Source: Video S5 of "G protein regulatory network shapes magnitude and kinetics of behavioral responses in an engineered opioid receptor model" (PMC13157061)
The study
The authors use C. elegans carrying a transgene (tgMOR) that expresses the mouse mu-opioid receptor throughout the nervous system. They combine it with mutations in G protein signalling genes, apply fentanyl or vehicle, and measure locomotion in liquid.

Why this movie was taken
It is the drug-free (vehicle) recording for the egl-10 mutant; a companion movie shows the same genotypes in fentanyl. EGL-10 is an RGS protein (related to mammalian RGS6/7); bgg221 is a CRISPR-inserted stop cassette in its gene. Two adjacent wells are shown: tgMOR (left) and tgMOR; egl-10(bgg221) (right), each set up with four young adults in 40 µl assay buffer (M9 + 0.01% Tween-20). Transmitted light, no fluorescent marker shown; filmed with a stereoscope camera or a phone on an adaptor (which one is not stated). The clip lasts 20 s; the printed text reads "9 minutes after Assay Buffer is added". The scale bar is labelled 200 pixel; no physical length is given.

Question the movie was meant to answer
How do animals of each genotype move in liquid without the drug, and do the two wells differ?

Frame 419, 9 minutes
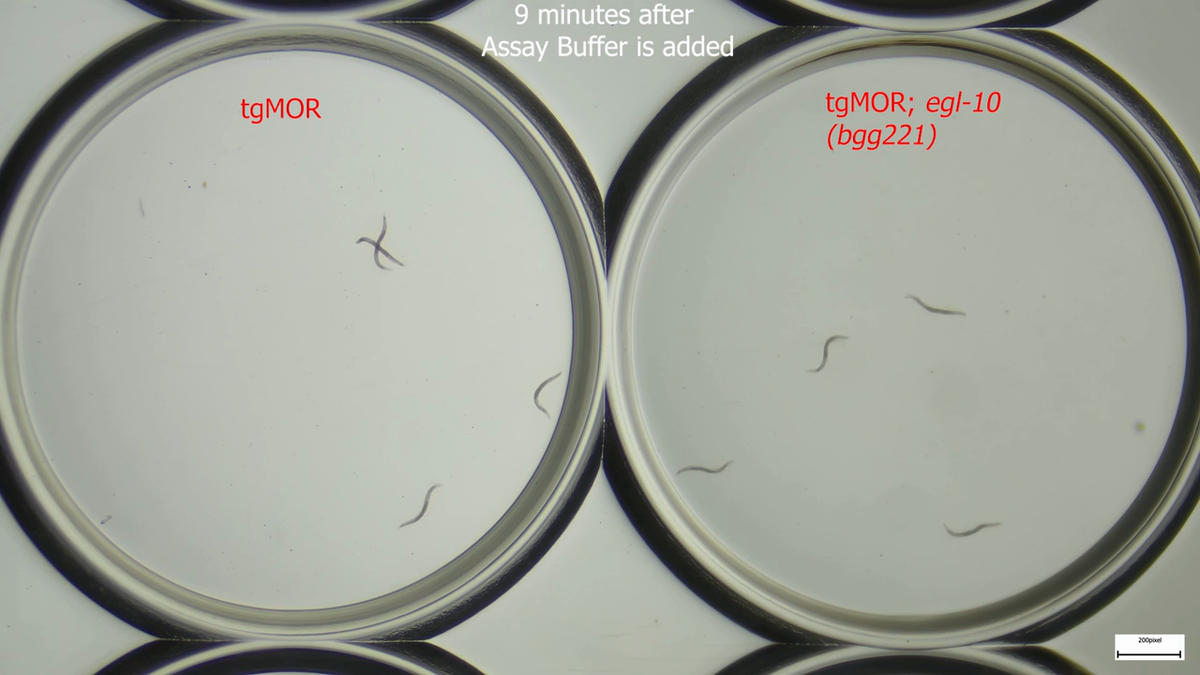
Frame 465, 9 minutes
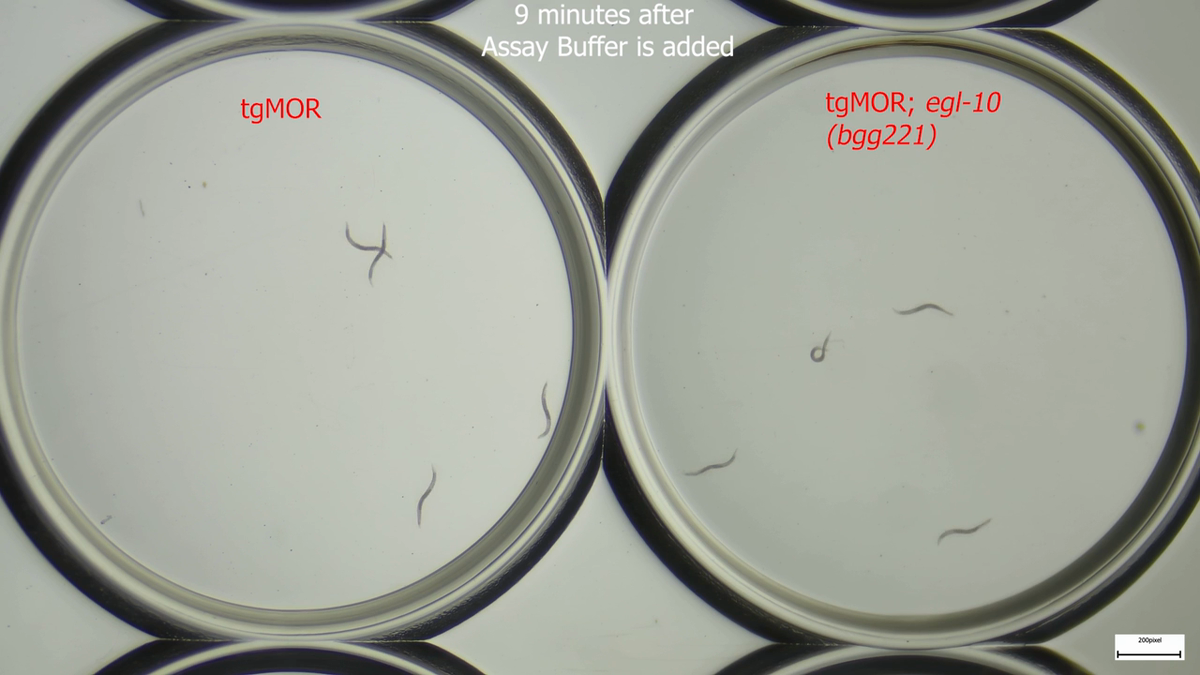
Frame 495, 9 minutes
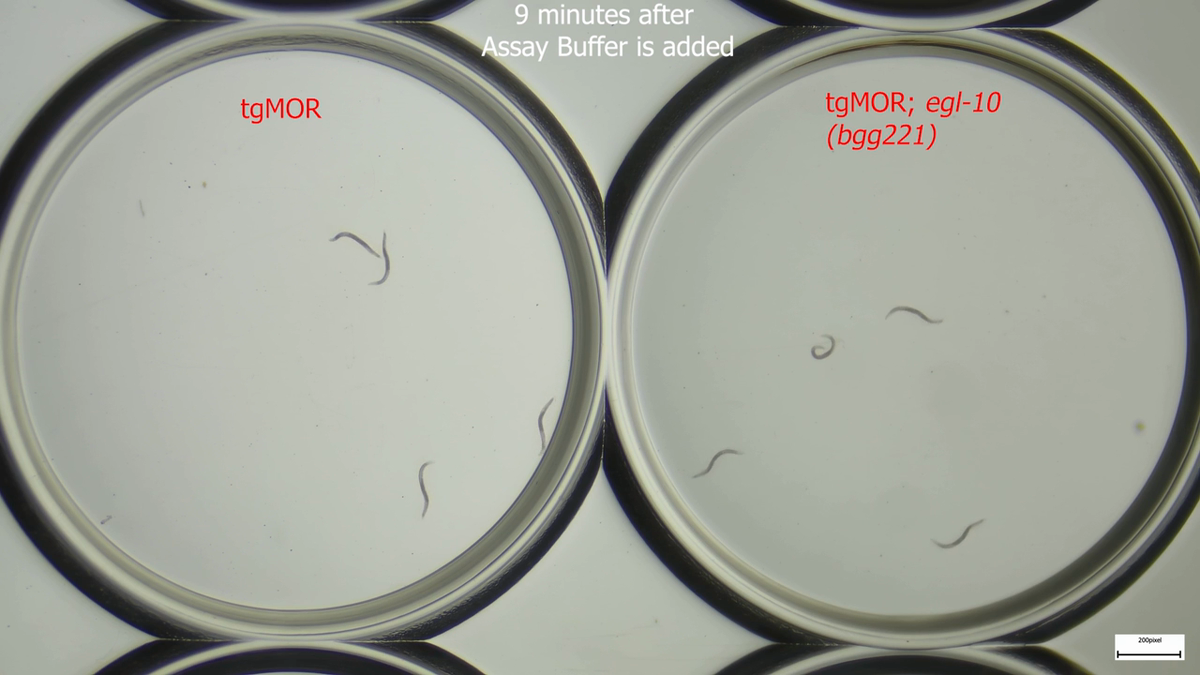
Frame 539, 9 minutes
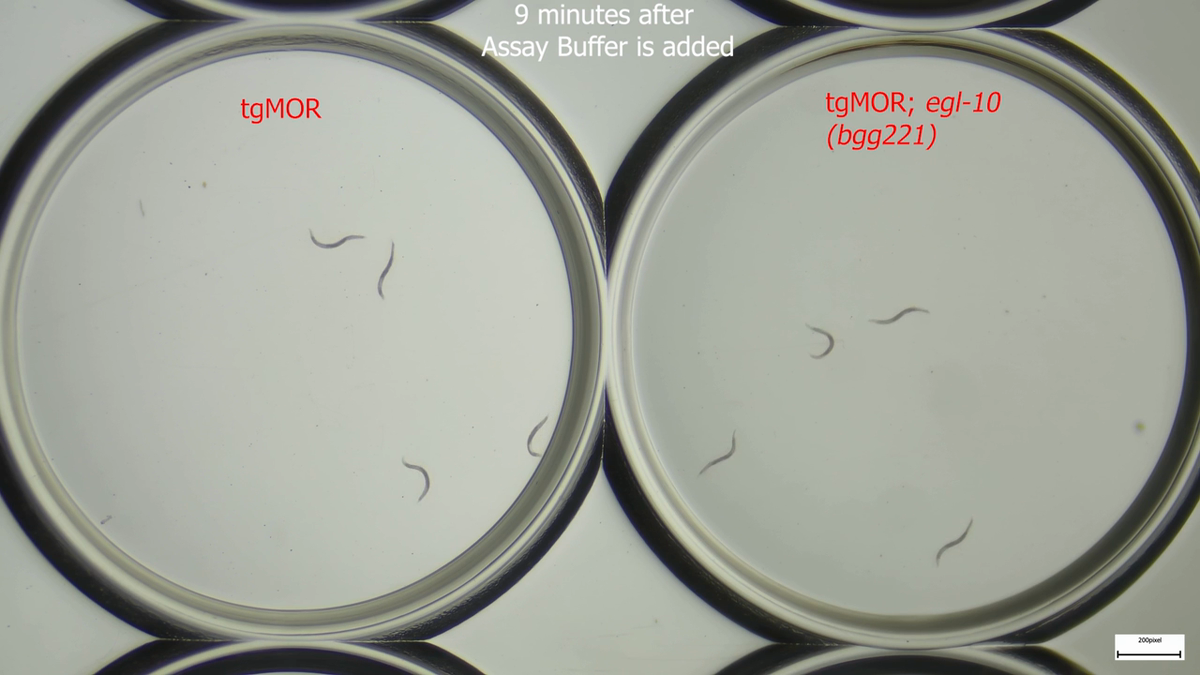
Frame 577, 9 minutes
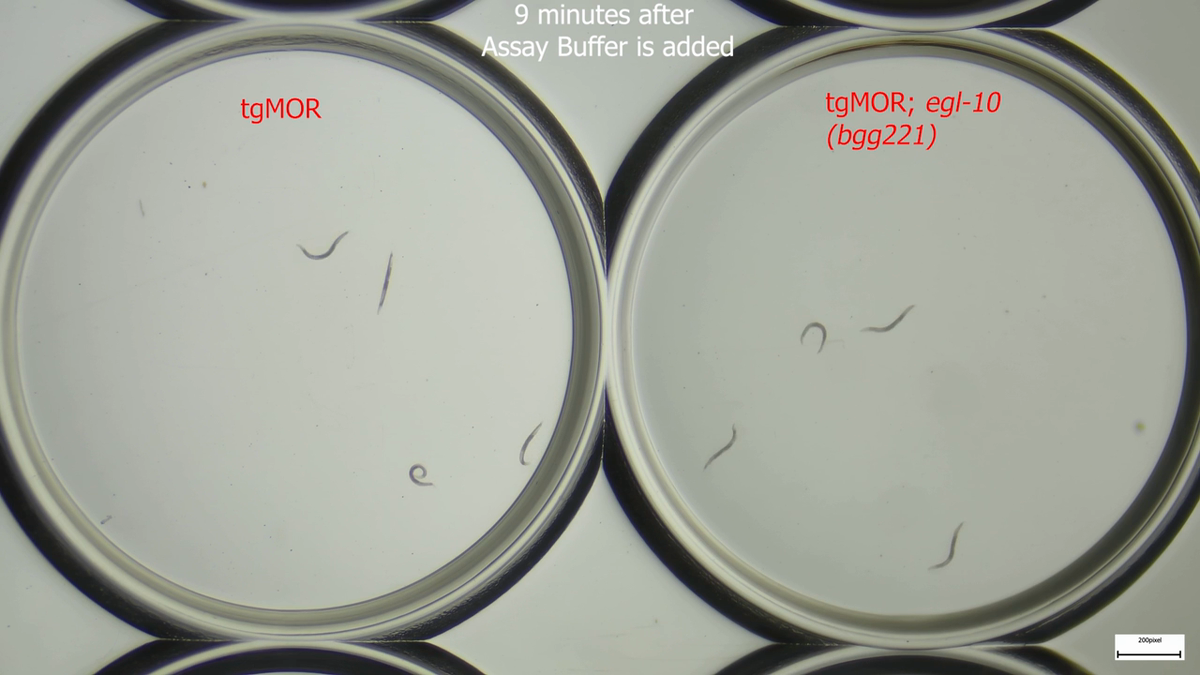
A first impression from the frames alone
A coil held at one end while the rest of the body keeps beating at swim pace. Seen: after closing into a ring (446-463), this worm lets one end out (472-481). The free part then swings in and out while the other end stays rolled, and the roll shrinks through a hook (489-532) into full swimming. Earlier frame-by-frame notes put the inward swings about 0.67 s apart, close to the neighbours' beat. Inference: the rhythm generator runs on while a separate one-sided contraction is imposed locally, so swim and turn commands may add along the body instead of excluding each other. Coiled turns in crawling worms are already described as a wave plus a curvature pulse. The unusual part here is a pulse lasting several beats in liquid. Passive dragging of the free end is an alternative.

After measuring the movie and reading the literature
A coil creeps tailward while the front swims
In one curl of one swimming worm, the coil began at the leading end and crept to the tail over about 2.6 s while the freed front kept beating at that worm's own swimming pace.

What could not be tested comes first. Muscle activity was not imaged, the head was not identified by anatomy, and I did not check whether the midline fit could detect a beat inside an overlapped coil. The long form was seen in 1 of 7 enlarged curls in this movie, and in 0 of 4 other movies opened, most of them checked only by eye.

A swimming worm usually sends alternating bends from head to tail. Here one drug-free egl-10 mutant curls up, and one part of it swims while another stays rolled. The pixels confirm both activities but change the picture of the coil.

The end that later leads swimming curls in first, goes round inside the ring, and emerges at frames 459-463 while the other end still shows as a stub. A midline fitted backward from open frames gives reversed bends near the front at frames 467, 485, 503, 523, 545, 563 and 583, on average 0.64 s apart, alike during and after the coil. Each bend starts at the front and runs backward, so the free part has its own travelling curvature. Two refits agree on this.

The coil is not anchored at one end. It is a one-sided bend that passes along the body: its rear edge moves from 36% at frame 463 to 91% at 541, about 0.2 body lengths per second, against roughly 1.5-3 for the swim waves.

Whether swim and turn commands add is open. Three successive waves each reach further, and clear reversal appears only behind the moving edge. Against a strict division of the body, one of two refits shows a dip inside the band at frame 471, and the kymograph has weaker patches there. The head did not reverse for 2.3 beats while the ring formed, so a rhythm running on inside the ring is not shown.

No egl-10 effect can be claimed. Controls curl in the same movie, and one control in Video S3 held a posterior bend for about nine seconds while its front moved slowly, with few reversals and with the bend's strength varying.

The paper reports speed; the passages read, Figures 2 and 3 and the supplement legends do not mention coils. The nearest opened work, PMC5030097, describes turns in crawling worms as a head-to-tail curvature pulse with the body wave. What remains is one example in liquid in which the pulse is much slower than the beat. A 2009 paper on swimming turns was not available and may cover it. Tracking many such curls, with an added-ripple control, is the next test.

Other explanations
1. Simple sum of swim wave and turning pulse at each position: about 25%. For: described for crawling worms (PMC5030097); faint dips within the band. Against: no clear beat at s=0.5 and 0.65 while in the band.
2. Mechanical hold by self-contact, pulled out by the beating front: about 12%. For: the edge retreats as successive beats arrive and the body overlaps. Against: strong curvature persists in the open hook at 503-527.
3. Passive dragging of the free end: about 5%. Against: waves start at its tip and travel toward the coil at the interval of later free swimming. Muscle activity was not imaged.
4. egl-10 specific defect: about 5%, and not testable from one event. tgMOR controls also curl, and one in S3 holds a bend; but the exact form was 1 of 4 egl-10 and 0 of 3 tgMOR curls, far too few to compare.
5. Tracking or video artefact: about 3% for the main event, which is plain in raw frames; higher for detail inside the closed ring.
Rival 1 overlaps with the main account, so figures do not sum to one.

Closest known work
Nearest: PMC5030097 (Broekmans et al. 2016, passages opened). Same: coiled turns in crawling worms as body wave plus curvature pulse; the escape omega turn 'propagates head-to-tail'; the body wave progresses during the turn. Left as new: one example in liquid, with the bend spanning several swim beats and moving about ten times slower than the waves.
PMC4102393 (CeleST 2014, passages opened). Same: swimming worms curl into 'O' or '6' shapes, scored as percent of time. Differs: the passage says they stop and curl; no curvature dynamics within a curl.
PMC5780042 (2018, abstract opening only): separate body sections can generate rhythms, under optogenetics and ablation.
PMC2834598 (abstract opening only): quiescence in liquid.
Srivastava et al. 2009 on turning in swimming worms is cited in PMC5030097 but was not found or read; it may already cover this.

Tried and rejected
Forward tracking through the closed ring lost the leading end after ~457; backward tracking was used. Straight-line starts gave large residuals. Several crops missed the worm or gave partial views. Phase continuity across the ring: inconclusive. Pre-coil curvature at the leading end (221-426) not used because the fit cut that end off. My first wording, that beats stop at the coil's edge and show no ripple inside, was too strong given the dip at frame 471 in one of two refits and the weaker patches in the kymograph; narrowed. The other six enlarged curls (tgMOR 181-191, 243-285, 551 to end; egl-10 55-73, 101-129, 175-209) did not show several beats in front of a held coil by eye; they were not tracked. The S3 beat period was judged by eye only.

